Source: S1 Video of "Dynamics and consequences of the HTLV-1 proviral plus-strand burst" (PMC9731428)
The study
The authors use live imaging, single-cell tracking and flow cytometry to study when human CD4+ T cells naturally infected with the retrovirus HTLV-1 express the viral protein Tax, and how these cells behave. Tax is encoded on the plus-strand of the integrated provirus and serves as a marker of plus-strand expression.

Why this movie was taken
It follows Tax expression over time in single cells. The cells are d2EGFP TBX4B, a non-malignant T-cell clone carrying one provirus copy and a stable reporter: a Tax-responsive promoter driving d2EGFP, a short-lived green fluorescent protein. Green reports Tax activity; grey is phase contrast and shows all cells. No drug treatment is described. Cells sit in a poly-D-lysine-coated well and were imaged with a 20x objective on an Incucyte every 20 min for 30 h. There is a single panel, with a clock at top left. Scale bar (bottom right) 20 µm.

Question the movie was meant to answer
How does the green reporter signal in individual cells behave over the 30 h of observation?

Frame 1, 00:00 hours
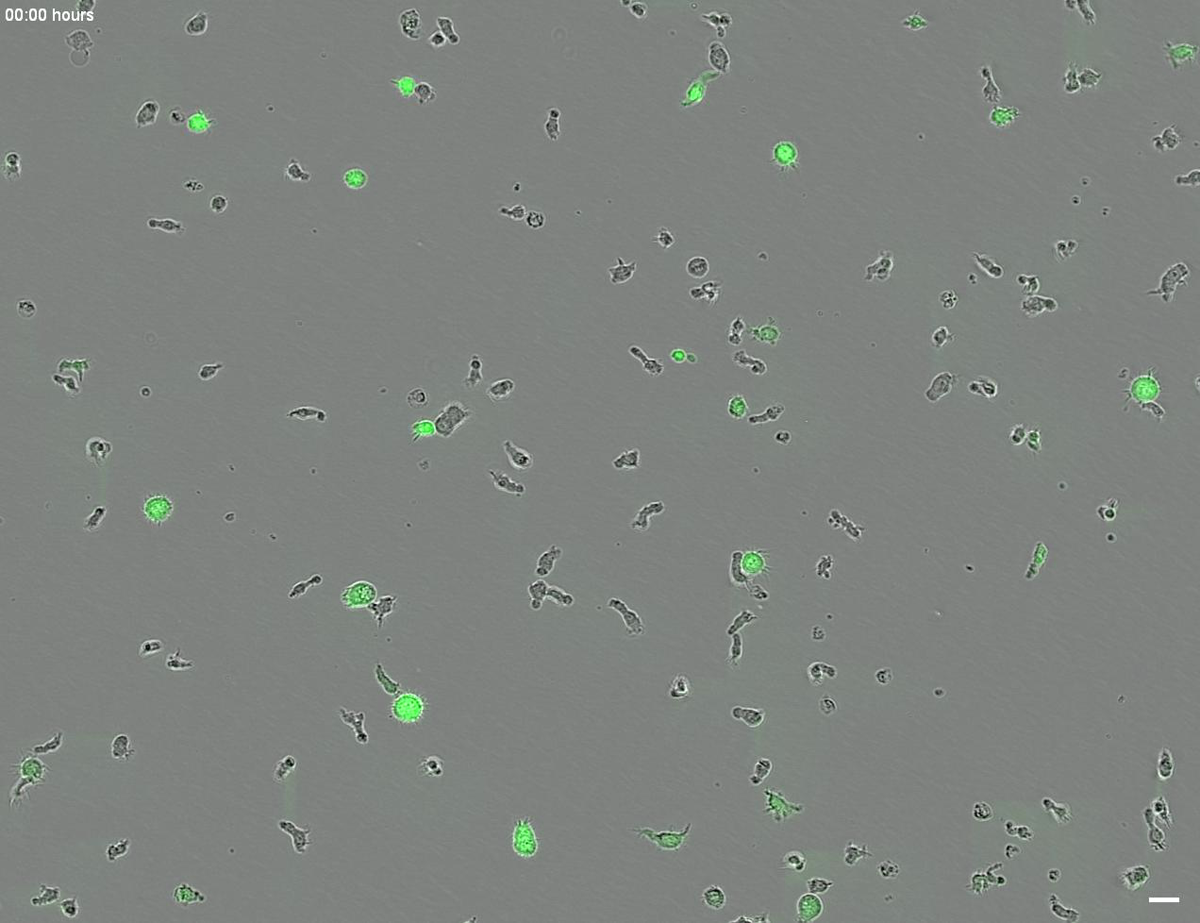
These are human CD4+ T cells of one clone, all carrying the same single HTLV-1 provirus, so differences between them reflect how that provirus is being used, not where it has integrated. From other work, the plus strand is mostly silent in such cells and is transcribed in intermittent bursts. Tax made in a burst recruits CREB and its coactivators to the viral promoter, amplifying plus-strand transcription. Here Tax also drives the reporter promoter. Because d2EGFP is degraded within a few hours, its signal should rise and fall with Tax activity, though it lags behind through synthesis, maturation and decay. Following single cells for 30 h can therefore show whether Tax switches on, how long it lasts and whether it switches off.

At the start the population is already split: most cells have no detectable reporter, while a minority, roughly a fifth, span faint to very bright, as expected if cells are at different stages of unsynchronised bursts. Several of the brightest cells are large, rounded and covered in spiky protrusions, whereas many silent cells are elongated and polarised like crawling lymphocytes. This may reflect Tax-linked changes in adhesion and cytoskeleton, but some expressing cells are elongated too, and one frame cannot show which cells are switching on or off.

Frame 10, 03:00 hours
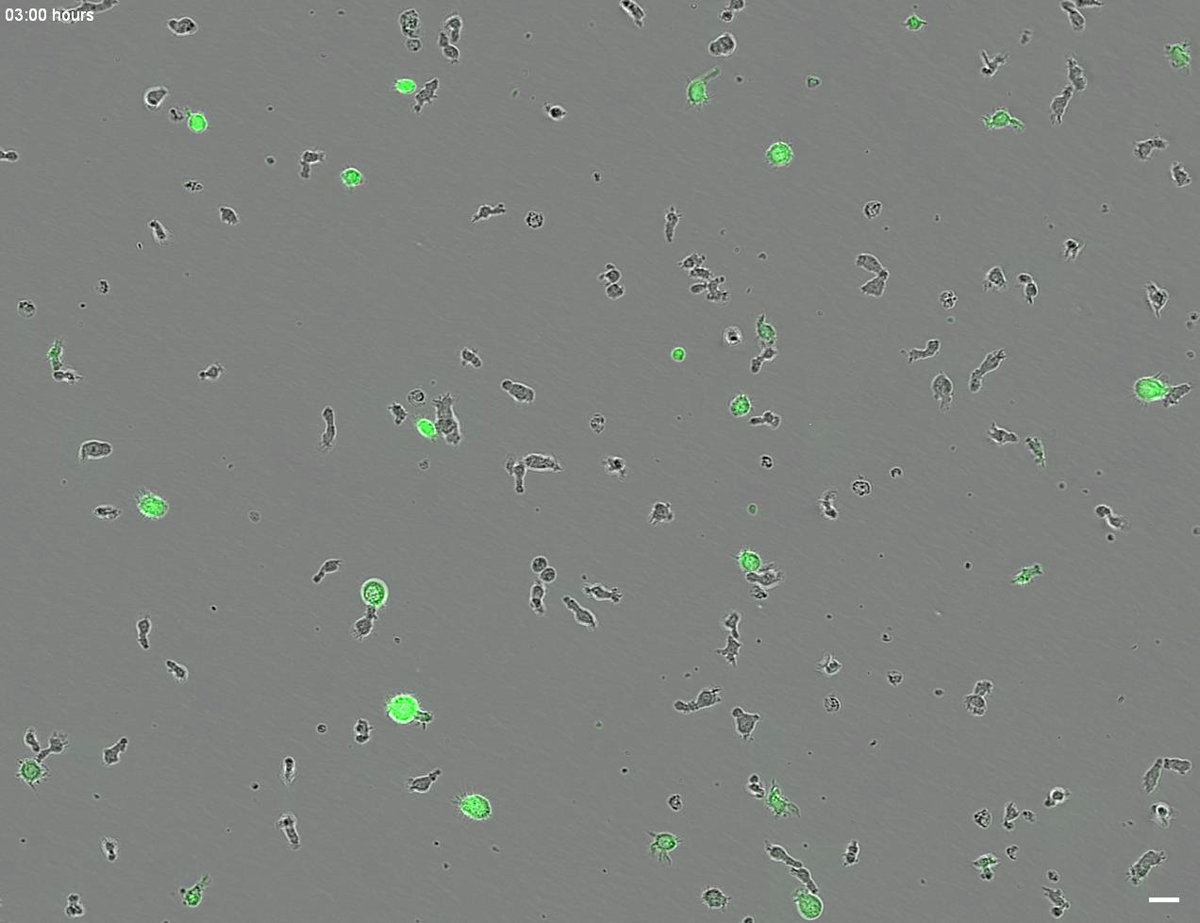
The bursts already under way are being sustained, with no clear new switch-on or switch-off among intact cells. Nearly all the bright cells from the start can be followed and remain bright. Since d2EGFP has a half-life of roughly two hours, decay alone should have dimmed them noticeably, so Tax is probably still driving fresh reporter synthesis, although small changes in the brightest cells could be missed.

Behaviour separates the two states more clearly than shape. Most strongly expressing cells barely leave their spot while silent cells crawl and rearrange around them, consistent with Tax-linked changes in adhesion and cytoskeleton. One bright cell does drift a few cell widths, and another alternates between drawn-out and compact, spiky forms, so neither trait is absolute. Silent cells repeatedly touch expressing ones, but these contacts do not show viral transfer.

One silent cell rounds up and becomes two small round cells between 02:40 and 03:00, probably a division, so at least some silent cells are cycling.

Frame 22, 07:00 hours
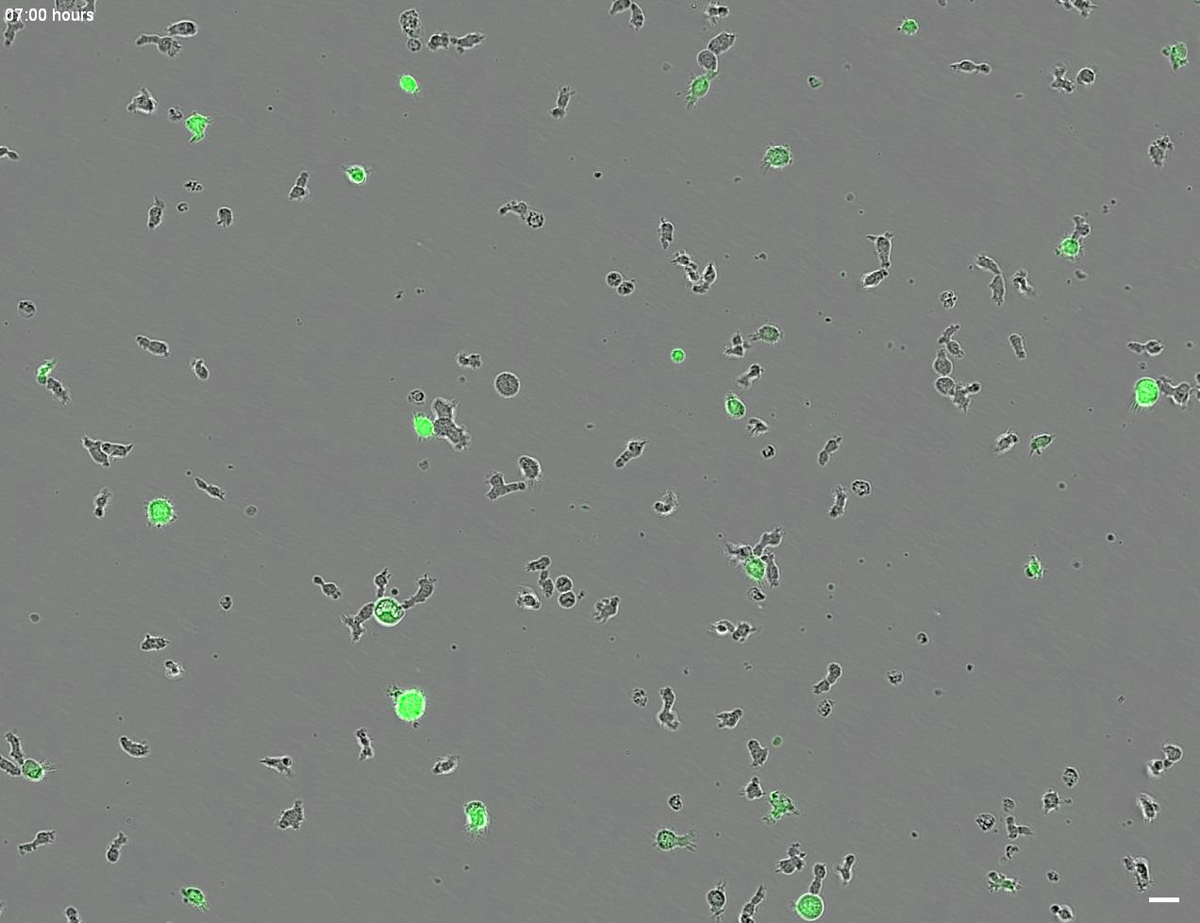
Most bursts still run past seven hours, several reporter half-lives, which strengthens the case for continuing Tax-driven synthesis, but the cells are now going separate ways. Reporter halves in a large, round, spiky cell near the top that was among the brightest at the start, and falls in the elongated expressing cell beside it and in a weaker spiky cell near the centre. The very bright right-edge cell and several others gain signal meanwhile. Opposite trends in neighbours argue against an imaging cause, so Tax output is probably rising and falling independently in each cell.

I find no convincing switch-on. An expressing cell that seems to appear at the upper right between 04:20 and 05:00 is probably one that vanishes nearby, having crawled up to about 90 µm in 40 min, so Tax expression does not always immobilise a cell.

Silent cells gather around a large, vacuolated expressing cell, from one contact to several. In other work Tax strongly raises ICAM-1 (PMC3185711), which could tether neighbours through LFA-1, though chance encounters remain possible.

Another silent cell rounds up by 05:00 and is two daughters by 05:40; neither acquires detectable reporter, and no expressing cell clearly divides.

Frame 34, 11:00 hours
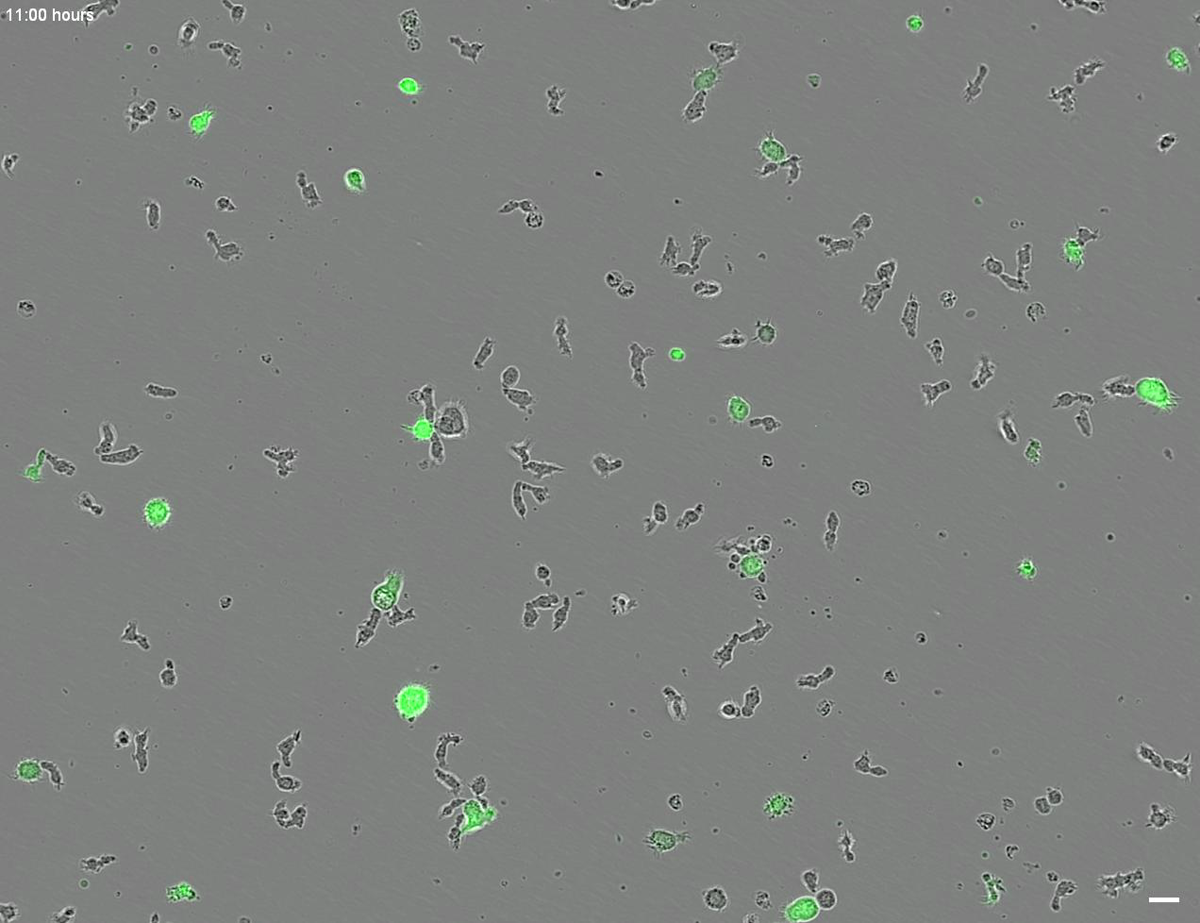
Tax activity falls substantially in a subset of cells while other bursts strengthen. Near the top, the elongated expressing cell loses almost half its remaining signal and is at about a third of its starting level, while its round, spiky neighbour bottoms out at about 40% of its start near 08:20 and stops falling. The spiky cell near the centre drops to roughly a tenth by 10:00, and a stretched cell near the bottom to about half. These falls take longer than the reporter's half-life of about two hours, so synthesis is probably tapering rather than stopping outright. The right-edge and bottom-edge bright cells keep rising, and I find no convincing switch-on. The small, round, motionless bright cell near the centre needs caution, because a dying cell may stop degrading d2EGFP.

Expressing cells remain dynamic. The vacuolated cell stays round until 09:40, then elongates by 10:20 with its vacuoles gathered at one end.

Silent neighbours stay beside one bright cell throughout, supporting stable adhesion. One becomes large, round and spiky without detectable reporter, so this shape is not specific to Tax expression. Silent cells cycle actively: round cells become pairs at 07:20, 08:00, 10:20 and 10:40, none with reporter.

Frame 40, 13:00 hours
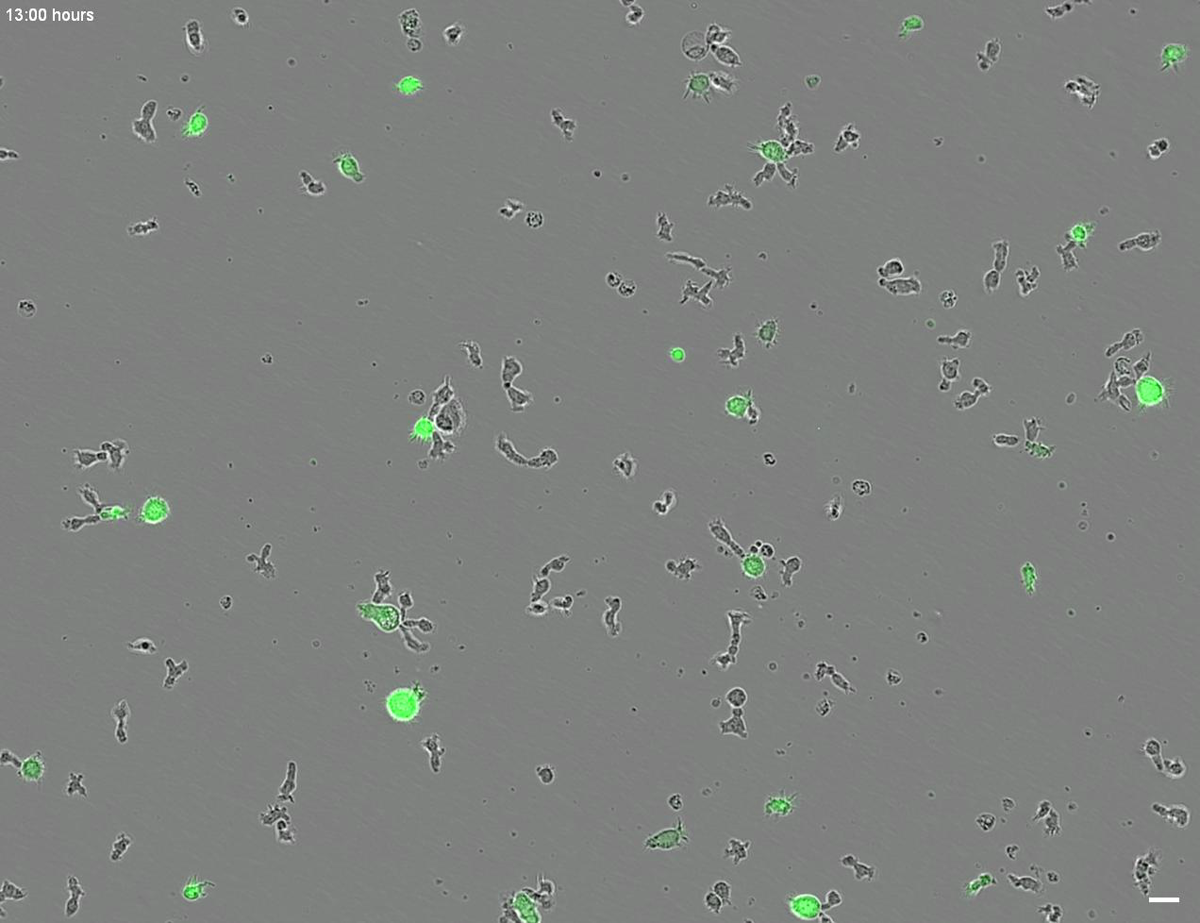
Some fading bursts turn around instead of ending. The spiky cell near the centre, almost without signal at 10:00, regains about twice its 11:00 level by 13:00, though it is still faint, and the round, spiky cell near the top brightens slightly after its low point. Tax positive feedback may be picking up again before the reporter has gone completely. The elongated cell beside the latter keeps fading, while most strong expressers hold or gain signal.

A round silent cell near the bottom edge becomes two bodies at 12:00, probably dividing, and both remain without detectable reporter at 13:00.

Silent cells now cluster around several expressing cells, including the very bright one at the right edge, which goes from about two neighbours to several. The vacuolated cell rounds up by 11:40, then re-extends in a new direction, while its silent partners shift position and increase. These contacts seem long-lived but rearrangeable, fitting Tax-linked adhesion, though mutual stickiness of activated T cells could contribute.

Adhesion does not anchor expressing cells permanently. One at the left crawls tens of micrometres with silent cells alongside, and a large expressing cell lower down moves about 60 µm between 12:40 and 13:00 after staying nearly in place.

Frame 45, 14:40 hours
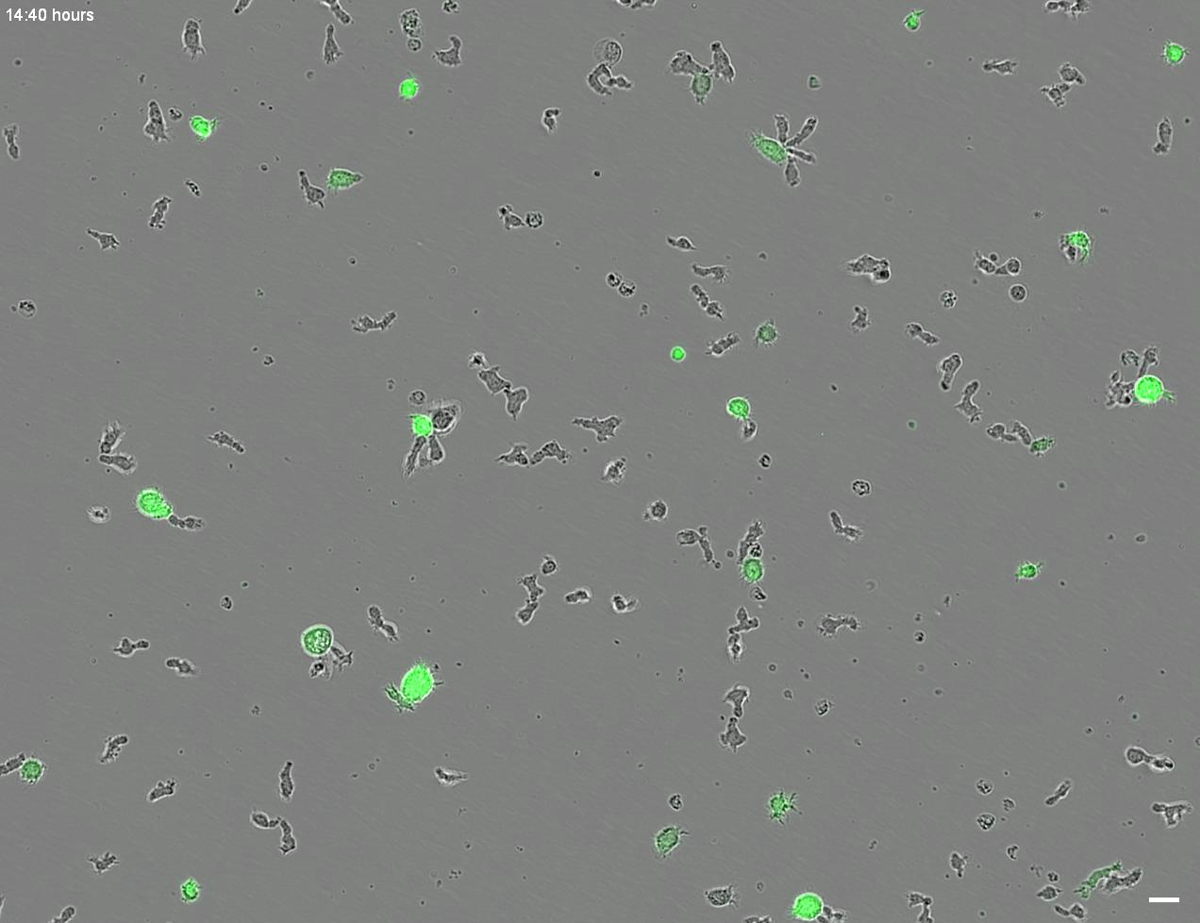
Tax output keeps recovering in several cells that had dimmed: signal rises in the spiky cell near the centre, in the round, spiky cell near the top and in a stretched cell near the bottom, while the elongated cell near the top fades further. The large clustered expressing cell at the bottom edge probably crawled out of view.

The silent cell near the bottom edge that seemed to divide does not stay divided. Its two bodies lie together until 13:40 and are one large, round cell from 14:00, probably because cytokinesis failed and the furrow regressed; close overlap cannot be excluded. It has no clear reporter.

The contacts now look polarised. The vacuolated cell extends a process away from its silent partners, which gather at its vacuole-filled end, then shifts about 45 µm, rounds up by 14:40 and keeps fewer neighbours. Near the top, four silent cells likewise fan out from one end of an elongated expressing cell. In other lymphocytes, adhesion molecules such as ICAM-1 concentrate in the rear uropod, which may explain this, though it is not labelled here.

At the left, a small expressing cell and its large bright neighbour come to look like one body by 13:20. Close adhesion or overlap is likelier than Env-driven fusion, but these frames cannot decide.

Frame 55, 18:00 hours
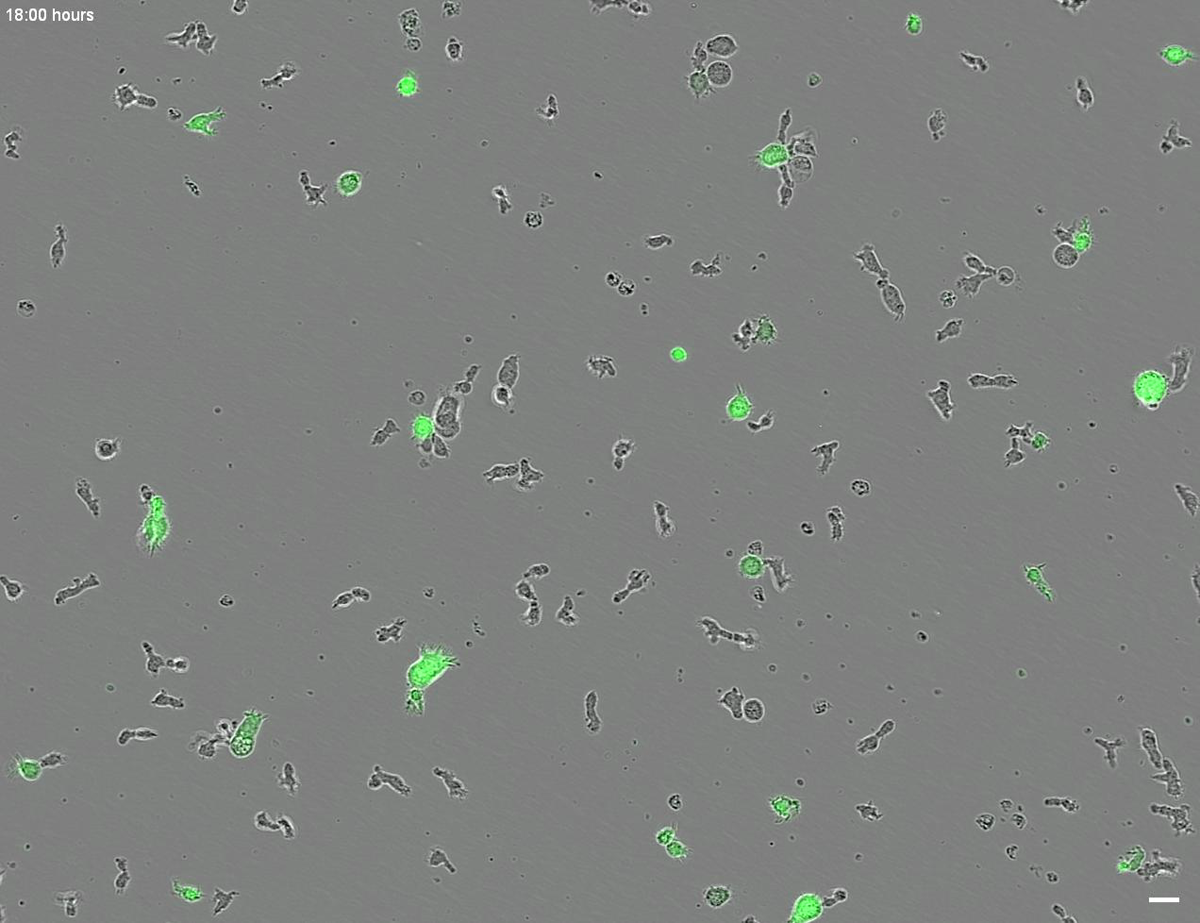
The provirus switches on in a cell without clear reporter at 14:40, the first convincing case. A large spiky cell near the bottom edge shows weak signal by 16:20, distinct by 18:00 and still rising. It is the same body that probably failed to complete cytokinesis at 14:00. Since d2EGFP needs time to be made and mature, Tax activity presumably began earlier.

Its expressing neighbour probably divides: it rounds up at 15:20 to 15:40, then draws out, and is two small bodies by 17:00, both carrying reporter. Their combined signal grows well beyond the mother's, so Tax is probably still being made after mitosis as well as inherited.

Other cells diverge. The round, spiky cell near the top climbs back almost to its starting level, while the elongated cell beside it falls to about a tenth of its start, the closest yet to a switch-off.

Contacts stay selective but reversible. The right-edge expressing cell drops from several silent neighbours to one. The vacuolated cell moves roughly 85 µm between 17:20 and 18:00, yet silent cells remain at its vacuole-filled end, supporting firm but mobile adhesion.

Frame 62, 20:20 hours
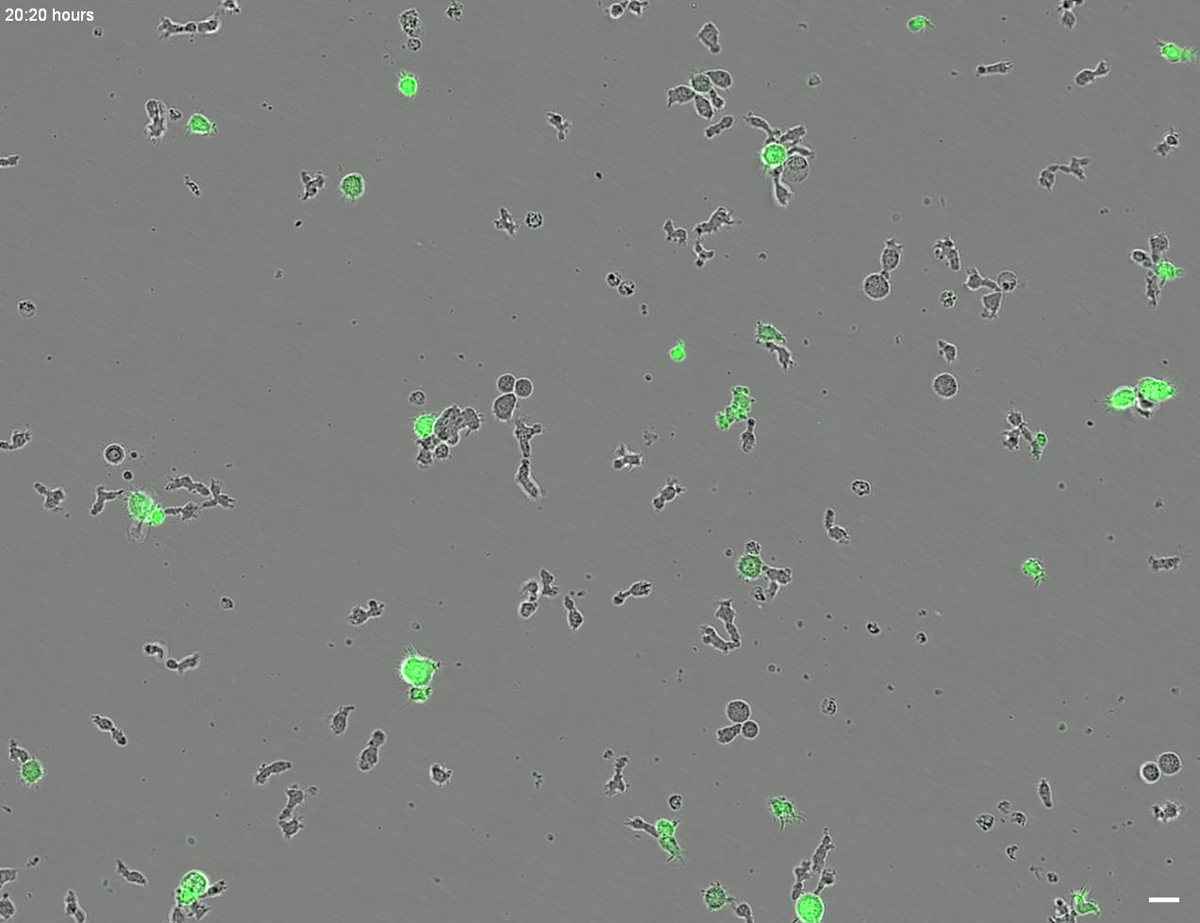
Strong Tax expression does not stop these T cells from cycling. The very bright right-edge cell is large and round at 18:00 and 18:20, draws out by 18:40 and is two bright, spiky cells from 19:00, still touching at 20:20. Mitotic rounding may also explain why it had shed silent neighbours. The sisters' combined reporter is already slightly above the mother's, where inheritance alone would have let it fall, so Tax is probably still driving synthesis. Other work on this clone finds mitotic genes raised in mid-burst (PMC9135347). Another bright cell, near the centre, rounds up from 19:20 to 20:00 and is lobed at 20:20, probably dividing.

The newly switched-on cell near the bottom edge keeps brightening. The elongated cell near the top has almost gone dark, at under a tenth of its starting signal, but a trace remains.

The vacuolated cell crawls roughly 100 µm between 18:00 and 18:20 to another expressing cell near the lower left edge and stays attached, so expressing cells adhere to each other as well as to silent ones. The small bright cell suspected of dying grows a protrusion by 20:20, so it is probably alive. At the left, a small and a large expressing body are again distinguishable, favouring adhesion over fusion. Silent cells also round into pairs, so cycling spans both states.

